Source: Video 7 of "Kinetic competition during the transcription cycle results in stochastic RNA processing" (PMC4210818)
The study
The authors label the intron and exon of a human β-globin reporter RNA in two colours in U2-OS (osteosarcoma) cells and follow its synthesis, splicing and release. They also test U2AF1, a splicing factor that helps recognise the 3′ splice site, and its cancer-associated point mutation S34F.

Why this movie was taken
It compares cells transfected with wild-type U2AF1 (left, labelled +U2AF1-wt) or the S34F mutant (right, +U2AF1-S34F), both Cerulean-tagged; Cerulean is not shown. Only the intron channel is shown: PP7 coat protein-mCherry (red) binds 24 PP7 stem loops in the reporter's last intron, so small red spots can mark RNA carrying the intron. A bright nuclear spot marks the transcription site; the large shapes in the nucleus are nucleoli, not RNA spots. Live laser scanning confocal imaging, 50 frames; the methods give a 3.26 s frame interval for the confocal videos. No clock or scale bar is printed.

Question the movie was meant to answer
Where are intron-containing RNAs found relative to the transcription site, and does this differ between wild-type and mutant U2AF1?

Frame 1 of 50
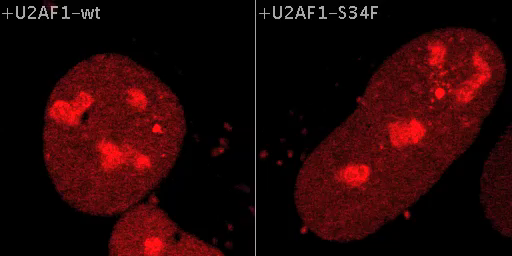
The reporter gene in each nucleus is being transcribed, and the S34F cell already has intron-containing RNA away from its gene. RNA polymerase II copies the β-globin reporter, and once the last intron emerges, PP7 coat protein-mCherry coats its stem loops. Many nascent RNAs on the gene together make the bright compact spot seen once in each main nucleus. U2AF1 normally contacts the AG at the 3′ splice site and helps U2AF2 recruit U2 snRNP. Splicing can finish before or after the transcript leaves the gene, and the excised lariat is usually degraded quickly. S34F alters a zinc finger that reads the sequence around this site, so it could shift that timing.

In the wild-type cell, the transcription site stands almost alone, with only a few faint specks nearby. In the S34F cell, many small spots cluster between the site and the adjacent nucleoli, with few farther off. These are probably released, unspliced RNAs, although this channel alone cannot exclude excised lariats. The diffuse nucleoplasmic haze is mostly unbound coat protein, which also accumulates in nucleoli. The dots outside the nuclei are probably coat-protein aggregates or vesicles rather than exported RNA, since they occur around both cells. One frame cannot show whether the spots move.

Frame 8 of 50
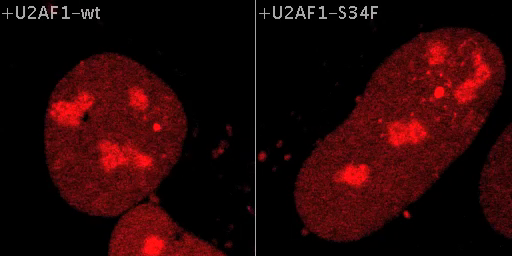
The S34F cell's intron-containing RNAs are mobile, which supports the idea that they have been released from the gene. Over about 23 s, the small spots change arrangement from one frame to the next, while the transcription site stays put and bright, as expected for a gene held in chromatin that keeps several nascent RNAs. The spots first lay mainly between the gene and one adjacent nucleolus; they now also lie on the gene's other sides, with a few nearer the central nucleolus.

This looks like RNA-protein particles diffusing between chromatin and nucleoli. Their density near the gene probably reflects continued release plus loss by splicing or decay before they spread far, though local confinement could also hold them there. At 3.26 s per frame, and with particles leaving the focal plane, individual RNAs cannot be followed reliably.

The wild-type cell shows only one or a few specks near its active gene at a time, so some intron-containing RNA probably escapes there too, but much less.

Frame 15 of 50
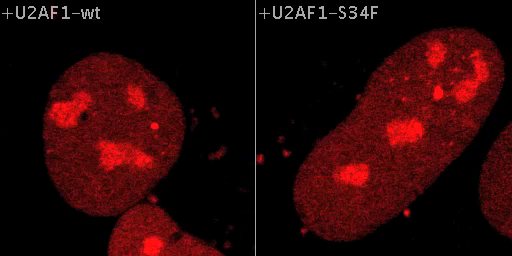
The S34F gene keeps company with intron-containing RNA that is spread through its half of the nucleus without filling the rest. Over another 23 s or so, most small spots rearrange in every frame. Several lie on the side of the gene away from the long nucleolus, and a few are beyond the central nucleolus, toward the nuclear edge, about as far out as in the first 23 s. The far end of the nucleus stays almost free of them.

One particle behaves differently. Between the central nucleolus and the nuclear edge, it appears and then stays in place for the last four frames, about 10 s. Such an RNA is probably held by chromatin or a nuclear structure, so free diffusion does not describe every particle.

In other work, nuclear RNA particles move randomly through channels between chromatin, and the trip from gene to nuclear pore was calculated to take 6 to 50 min (PMC5501912). The gradient therefore fits slow spread from one source, probably with splicing or decay removing RNAs on the way. It makes tight confinement beside the gene less likely. The gene's brief elongation in the latest frame could be an RNA leaving or a passing particle, but a single frame cannot settle it.

The wild-type gene also stays active, with only a few transient specks close by, so the contrast between these two cells persists.

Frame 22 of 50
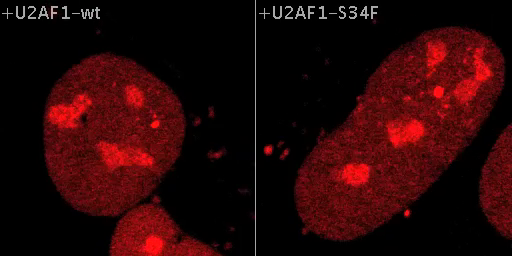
The S34F cell appears close to a steady state, in which release of intron-containing RNA is roughly balanced by loss. Over another 23 s the small spots keep rearranging around the gene and adjacent nucleoli, yet they neither build up nor advance as a front into the far end of the nucleus. Splicing, lariat decay or slow dispersal, including out of the focal plane, could each supply that loss. The particle held beyond the central nucleolus stays in place for three more frames, about 20 s in all, and then is gone, so a halted RNA can evidently leave, be processed or drift out of focus.

The elongation of the S34F gene lasts into the next frame at a different angle, then the site rounds up, with small bumps returning briefly. This fits RNAs leaving or passing beside the gene, which itself stays bright. One spot sits at the nuclear edge for two successive frames, brighter in the second, and then disappears. That is compatible with an RNA pausing at the rim, but nothing shows it crossing, and it could be a cytoplasmic particle.

The wild-type gene gains a touching speck at times and, early in this interval, has three distinct particles around it. Its intron-containing RNA therefore probably escapes now and then, making the difference between these two cells one of amount.

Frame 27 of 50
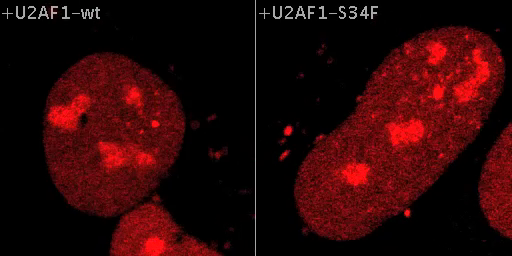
The S34F cell still holds a mobile pool of intron-containing RNA around its gene, with much the same reach as before. Over about 16 s, spots surround the gene, and a few appear past the central nucleolus toward the nuclear edge, as some did in the first half-minute, while the far end of the nucleus stays nearly clear. This keeps the source-plus-loss picture: RNAs leave the gene's surroundings but few survive, or travel, far.

The number of visible spots jumps within a single 3 s step, probably too fast for a matching burst of release or splicing. Particles moving through the thin optical section are the likelier cause, so the steady state holds only on average. RNAs over the bright nucleoli would also be hidden.

The wild-type gene stands almost alone for several frames, then gains a few specks between it and the neighbouring nucleoli. Such occasional escape, or passage into focus, still leaves far fewer RNAs than in the S34F cell.

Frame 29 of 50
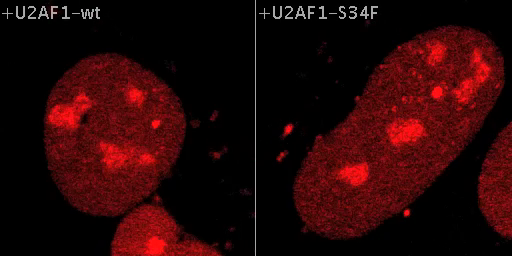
The S34F cell's intron-containing RNAs keep redistributing around a persistently active gene. The crowd between the gene and the nucleoli beside it is still there one frame on, then thins within a single 3 s step. By the latest frame a short row of particles lies on the gene's side toward the central nucleolus, with a few others bordering the long nucleolus. The particle beyond the central nucleolus is no longer visible. Nucleolar outlines also shift slightly, so a small focus change probably adds to this turnover; splicing or decay of that many RNAs at once is less likely.

The S34F gene itself becomes rounder while staying bright, probably because RNAs crowded against it moved off or left focus. Its centre is at the top of the display range, so a modest change in the number of nascent RNAs would not show. In the wild-type cell, the nearby specks mostly vanish, then the gene gains a small bulge. That could be an RNA leaving or passing, but one frame cannot distinguish them. Its surroundings remain much sparser.

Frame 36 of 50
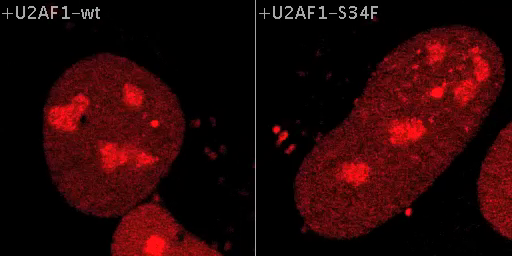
The S34F cell's pool of intron-containing RNA dips and recovers over about 23 s, consistent with a fluctuating steady state around a gene that stays active. Midway, only a few particles remain visible between the gene and its neighbouring nucleoli; by the end, several surround them again, with one beside the central nucleolus and another toward the nuclear edge. Release may help refill this space, but movement through the optical section could produce the same swing. The gene alternates between rounded and elongated, probably as RNAs detach or pass beside it.

Most faint specks in the far half of that nucleus last single frames, but one between the central and far nucleoli, toward the nuclear edge, keeps its place for two. It is therefore a real particle rather than noise, and probably a rare RNA that escaped splicing or decay long enough to get there.

The wild-type gene stays compact, with only an occasional faint speck nearby. Outside the S34F nucleus, a bright particle appears beyond the existing dots and in the next frame lies closer to them and to the nucleus. That is the opposite direction from export; a mobile vesicle or aggregate is likelier.

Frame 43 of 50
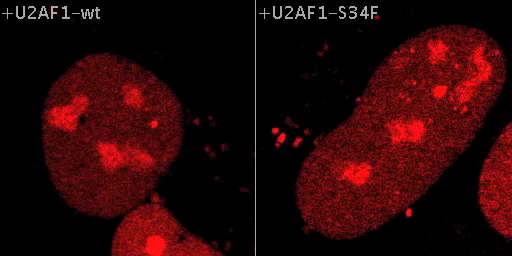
The S34F cell is still releasing or retaining intron-containing RNA around its gene, more than two minutes into the movie, without building up a larger pool. Over about 23 s, particles first sit beside the gene, thin to a few, then return. By the latest frame, some lie toward the nuclear edge past the small nucleolus and a tight group borders the end of the long nucleolus. This group appears within one frame, so it more likely came into focus or out from over the nucleolus than was released all at once.

A compact particle near the nuclear edge in the far half is clear in one early frame, and a fainter one lies at nearly the same place in the latest. Rare RNAs may therefore travel that far and linger, though a cytoplasmic particle overlying the edge could look the same.

The wild-type gene gains a few nearby specks, which soon fade, and keeps its own signal. The slow dimming of this whole nucleus since the start, nearly a fifth, is shared by the nucleoplasm and nucleoli, so it is probably bleaching and says nothing about transcription.

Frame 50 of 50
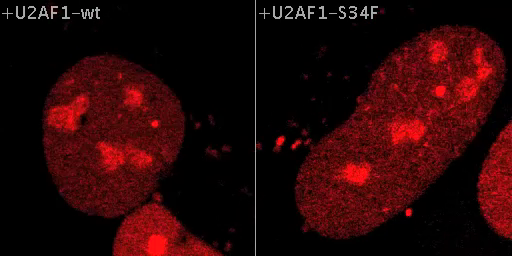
The S34F cell's intron-containing RNAs keep turning over around an active gene to the end, about 160 s. The tight group by the long nucleolus is gone one frame later, supporting movement through focus. Particles gather against the gene again, then few remain: the gene is round, with scattered specks nearby, one beside the central nucleolus and one in the far half. A pair of specks also shows in the far half midway, where single ones were seen before, so a few RNAs probably do travel that far.

The wild-type cell ends with a few specks around its gene and the nearest nucleolus, so this frame alone would hardly separate the cells. Over the whole movie they differ clearly: about nine separate particles per frame in the S34F nucleus against about two in the wild type, and about three times as many close to the gene. The swings in both cells are no larger than chance expects for so few particles. Fewer S34F particles are picked out late in the movie, but the image also becomes noisier, so this need not mean less release.

This fits S34F delaying splicing until after release. However, the S34F site also looks larger, so higher transcription could contribute, and one cell per condition without the exon signal cannot separate these explanations or exclude lariats.

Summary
RNA polymerase II transcribes the β-globin reporter, and PP7 coat protein marks each RNA that still carries the last intron. Nascent RNAs make a bright site on the gene; splicing there, followed by lariat decay, should leave few labelled RNAs elsewhere. Over about 160 s both sites persist, as expected if transcription continues, but they are at the top of the display range, so their output cannot be compared.

In the S34F cell, small particles already surround the gene at 0 s, mostly toward the adjacent nucleoli, and within 20 s some lie past the central nucleolus. Most change place in every 3 s frame, so they are probably released RNAs moving through nucleoplasm; one stays put for about 20 s. About nine are visible per frame. They neither accumulate nor fill the far half, where their density is more than tenfold lower, which fits release balanced by splicing, decay or dispersal. Rises and falls in number are within chance, and movement through the optical section adds to them.

The wild-type gene has about two specks per frame, usually nearby, which suggests faster splicing or lariat clearance, or lower output.

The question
Partly answered. In the S34F cell, intron-containing RNAs lie both at the transcription site and away from it, mostly in the gene's half of the nucleus (frames 1, 15, 27 and 36). In the wild-type cell, the signal is mainly at the site, with occasional specks elsewhere (frames 1, 15 and 36). The difference is one of amount, about threefold close to the gene: frames 17 and 27 show several wild-type specks, and frame 50 barely separates the cells. The study's Video 5 also shows a few intron-labelled particles near an active gene, so occasional escape is not special to the wild-type cell here. The pattern fits S34F delaying splicing until after release. With one cell per condition and no exon signal, however, higher transcription, slow lariat decay or ordinary cell variation remain possible.

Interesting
1. The S34F particles stay concentrated in the gene's half of the nucleus without a visible build-up. Their range could reflect how long the intron survives after release, or slow movement among chromatin and nucleoli. In the study's Video 6, with splicing inhibited by spliceostatin A, intron-labelled RNAs fill the nucleus about evenly. Movement alone therefore need not hold them near the gene, and S34F looks more like a delay than a block. I am confident of the gradient and fairly confident that loss of the intron shapes it, although that is a different cell with a different treatment. Fast three-dimensional two-colour tracking in S34F cells, before and after adding the inhibitor, would test this.

2. The S34F transcription site alternates between rounded and elongated, for example elongated in frames 16 and 36 and round in frame 50. RNAs may pause beside the gene before dispersing, or the gene itself may change shape. The site in Video 5 also looks elongated at times, so this need not come from S34F. Confidence is low, because passing particles look similar. Labelling the gene's DNA and imaging faster would separate these.

3. One S34F particle between the central nucleolus and the nuclear edge stays in place from frame 12 to frame 18 and then vanishes. An unspliced RNA may be held there by chromatin or a nuclear body, perhaps while it is spliced. I am confident that it stays, but not of what it is. Following such particles with the exon label would show whether the intron signal disappears while the exon signal remains.

